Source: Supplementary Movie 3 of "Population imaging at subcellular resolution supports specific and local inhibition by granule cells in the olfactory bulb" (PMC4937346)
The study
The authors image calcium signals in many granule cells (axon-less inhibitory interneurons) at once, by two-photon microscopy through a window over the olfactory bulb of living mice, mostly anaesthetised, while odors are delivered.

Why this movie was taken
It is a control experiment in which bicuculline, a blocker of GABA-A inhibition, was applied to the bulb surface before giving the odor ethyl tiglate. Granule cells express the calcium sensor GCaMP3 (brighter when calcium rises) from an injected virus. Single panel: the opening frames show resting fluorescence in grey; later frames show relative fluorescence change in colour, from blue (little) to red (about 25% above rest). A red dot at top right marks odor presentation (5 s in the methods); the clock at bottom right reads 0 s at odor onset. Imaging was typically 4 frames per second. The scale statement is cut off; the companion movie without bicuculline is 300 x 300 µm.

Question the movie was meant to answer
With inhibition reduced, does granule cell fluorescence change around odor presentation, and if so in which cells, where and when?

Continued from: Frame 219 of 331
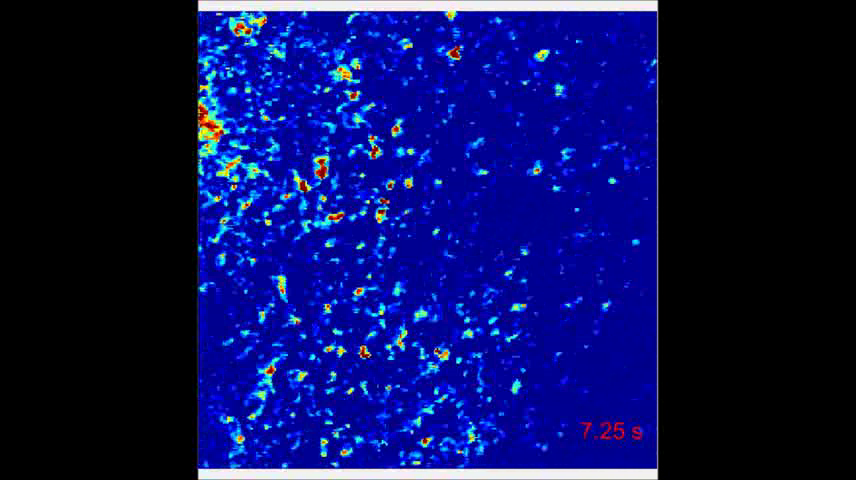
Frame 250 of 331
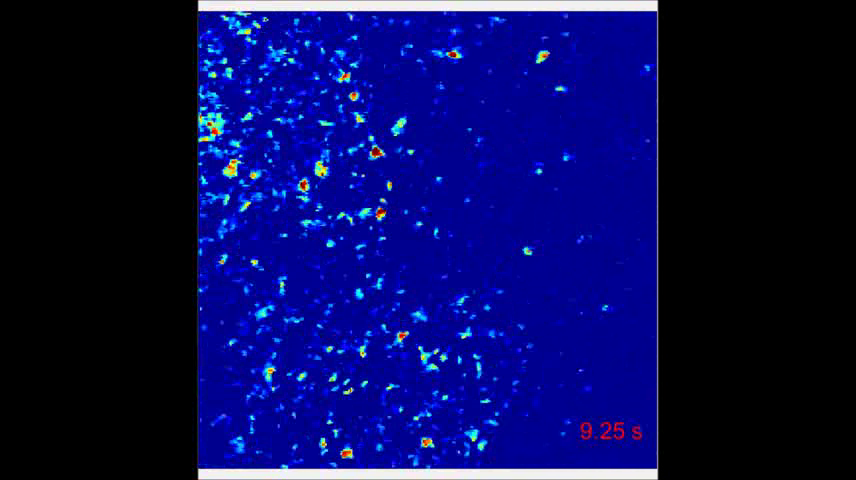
Granule cells are returning toward rest, but a small set of somata still holds calcium more than 4 s after the odor. The overall signal roughly halves between 7.25 and 9.25 s. The main cluster and edge neuropil brighten again at 7.5-7.75 s while the opposite half weakens, and the opposite half has its own brief peaks at 8 and 9 s. Such alternation fits breathing movement sampled at different phases better than renewed mitral and tufted input to one half.

The neuropil core shrinks to a weak patch and most signal between somata fades, while several compact cells around and beyond the cluster remain high. This favours slow clearance of large somatic loads, or continuing input to these cells, with GCaMP3 prolonging the tail. One bright cluster soma nearly disappears at 8.5 s and returns by 9 s, more like loss and recovery of focus than a fresh response. In the opposite half, the long-lasting compact soma finally dims, though two near the far margin are strong at 9.25 s. Even with bicuculline, activity across the population does not become self-sustaining.

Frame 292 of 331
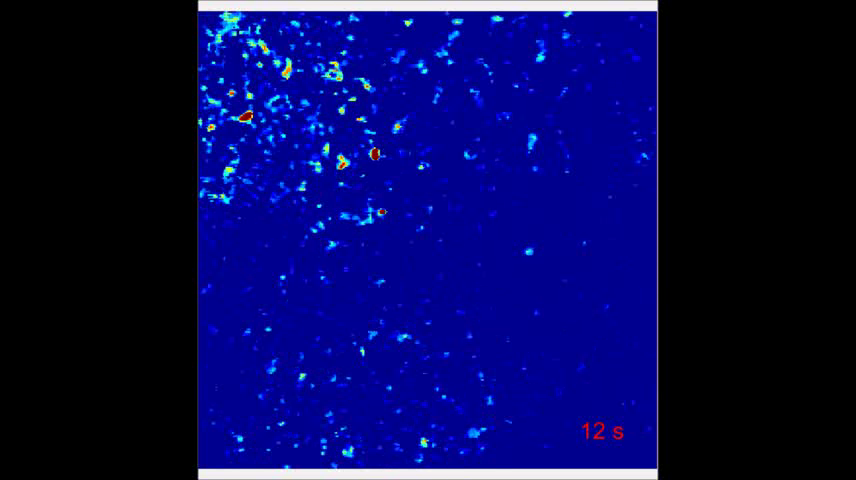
Most granule cells are drifting back toward rest, but a few remain strongly raised 7 s after the odor. One compact soma beside the main cluster stays well raised at every step, while a neighbour stays raised but weakens at 11 s. The edge neuropil loses its core. So long a tail exceeds GCaMP3 decay alone, so continuing mitral and tufted input or firing is plausible for these cells. Tissue displacement is a strong rival: many late spots sit roughly 1-3 µm to the same side of the somata seen at rest, as they would if the tissue had slowly drifted. The compact soma's spot still covers most of its resting outline, making it the better candidate for real calcium.

The remaining population rises and falls to the breathing-rate beat. The opposite half brightens at 9.75, 10.75 and 11.5 s and the cluster region at 10.5 and 11.25 s, while the cells shift sideways by about a micrometre in the same rhythm. Movement, more than repeated glutamate volleys, therefore drives these swings, and the opposite half's quiet at 12 s is a low point of the cycle, since its two somata near the far margin were still strong at 11.5 s.

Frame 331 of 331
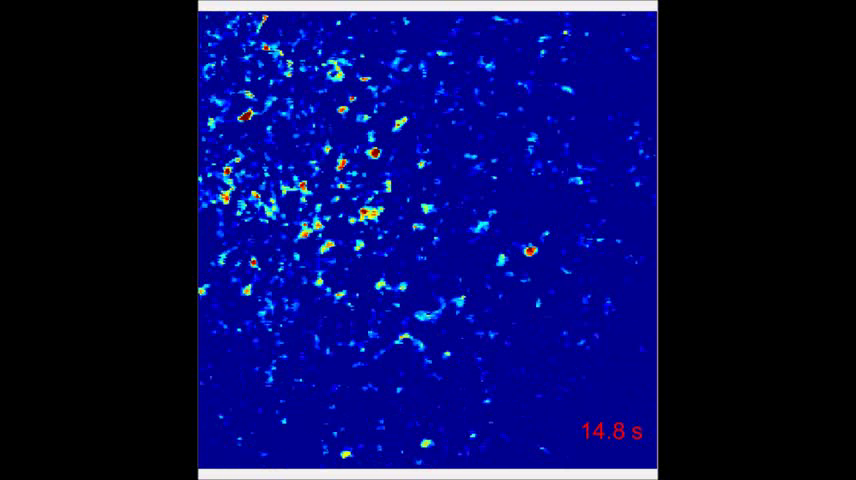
Granule cell calcium no longer shows a clear decline: nearly 10 s after the odor the overall signal hovers at about 5% of its peak, while a scattered set of cells has not returned to rest. The compact soma beside the main cluster stays raised at every step, dimming to under half scale only at 14.5 s, and the pair of bodies nearby remains raised, though variably, from 12.5 s on. Slow firing or lingering mitral and tufted input could sustain them; the lasting sideways offset of many spots from their resting somata could mimic it.

Other cells trade places. The two somata near the far margin flare at 12.5, 13.3 and 14.3 s, while a large cluster soma is strong at 12, 12.8, 13.8 and 14.8 s and nearly lost between. These turns come every 0.8-1 s, opposite in the two halves, and include the broad brightening at 14.8 s, so they fit breathing movement caught at different scan phases, not repeated volleys.

Overall, ethyl tiglate evokes a broad response with inhibition reduced, peaking and waning during the odor. How much of its unevenness reflects input, and how much resting brightness, remains open; bicuculline's contribution needs the untreated comparison.

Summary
Granule cells receive glutamate from odor-driven mitral and tufted cells at reciprocal dendritic synapses and return GABA; other GABAergic inputs restrain the granule cells themselves. GCaMP3 reports calcium entry following this excitation, with a lag. With bicuculline on the bulb, most cells stayed near rest from 4.75 s before ethyl tiglate until onset, apart from brief flickers, so reduced inhibition alone caused no visible population burst. A few somata rose by 0.75 s, many joined by 1 s and the rise was steepest by 1.25 s, suggesting a shared glutamate volley. Calcium spread through somata and probably dendrites, peaking around 2-2.75 s. It then fell to under half its peak by 4.75 s, with odor still present, and kept declining afterwards. At 14.8 s the population was far below peak, with scattered somata still raised. A regular ripple, opposite in the two halves, rides on this decline with sideways shifts of about a micrometre; it fits breathing near 2.9 per second, sampled four times a second by a line scan, rather than renewed volleys.

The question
Largely answered for this trial. Fluorescence does rise after odor onset: candidates appear at 0.75 s (frame 123), recruitment is clear at 1 s (frame 125) and widens through 1.5 s (frames 129-133). At the peak, over a third of the field exceeds 40% of the display scale. The cluster and edge neuropil look densest, but they are also brightest at rest and the displayed change follows resting brightness; relative to it, regions respond similarly. The response wanes during odor (frames 174-185), some outlasts it (frames 189-250), and selected somata remain raised at 14.8 s (frame 331). Movement and the saturated scale make single-cell timing, amplitude and responder counts unreliable. In the companion trial without bicuculline, apparently of another field, at most about 6% of the area passes the same level, the peak comes later (around 3.5 s) and half-decay falls near 7.25 s instead of 4.75 s. That fits a stronger, faster but shorter-lived response under bicuculline, though one unpaired trial each cannot prove the drug's effect. Suppression below rest is invisible on this scale.

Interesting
First, a compact soma beside the main cluster, already bright at rest, is raised at 1 s and still strong at 14.8 s. It may keep firing or receive lingering mitral and tufted input. Many late spots are offset to the same side of their resting somata, so drift could mimic persistence, although this one still covers most of its soma. Moderate confidence in the persistence, low in the cause. Repeat trials with a calcium-insensitive red label and targeted electrical recording would test this.

Second, calcium wanes before the odor ends despite bicuculline, whereas the companion trial without it stays near its lower peak until about odor end. Stronger initial firing might exhaust synapses or recruit GABA-B inhibition sooner; receptor neuron or mitral and tufted adaptation could contribute. High confidence in the early decline, low in the mechanism. Paired trials in one field, imaging of receptor-neuron terminals and mitral cells, and a GABA-B blocker would separate these.

Third, regions differ in timing even when each is compared with its own peak: one corner reaches half-maximum 0.25-0.5 s after the cluster, while the far corner of the opposite half rises early but is half-decayed by 3.5 s. Different mitral and tufted partners could set these times; focus drift, blood absorption, saturation or labelling could too. Moderate confidence in the pattern, low in the cause. Different odors in the same field, glutamate imaging and breathing-locked, faster scanning would test this.

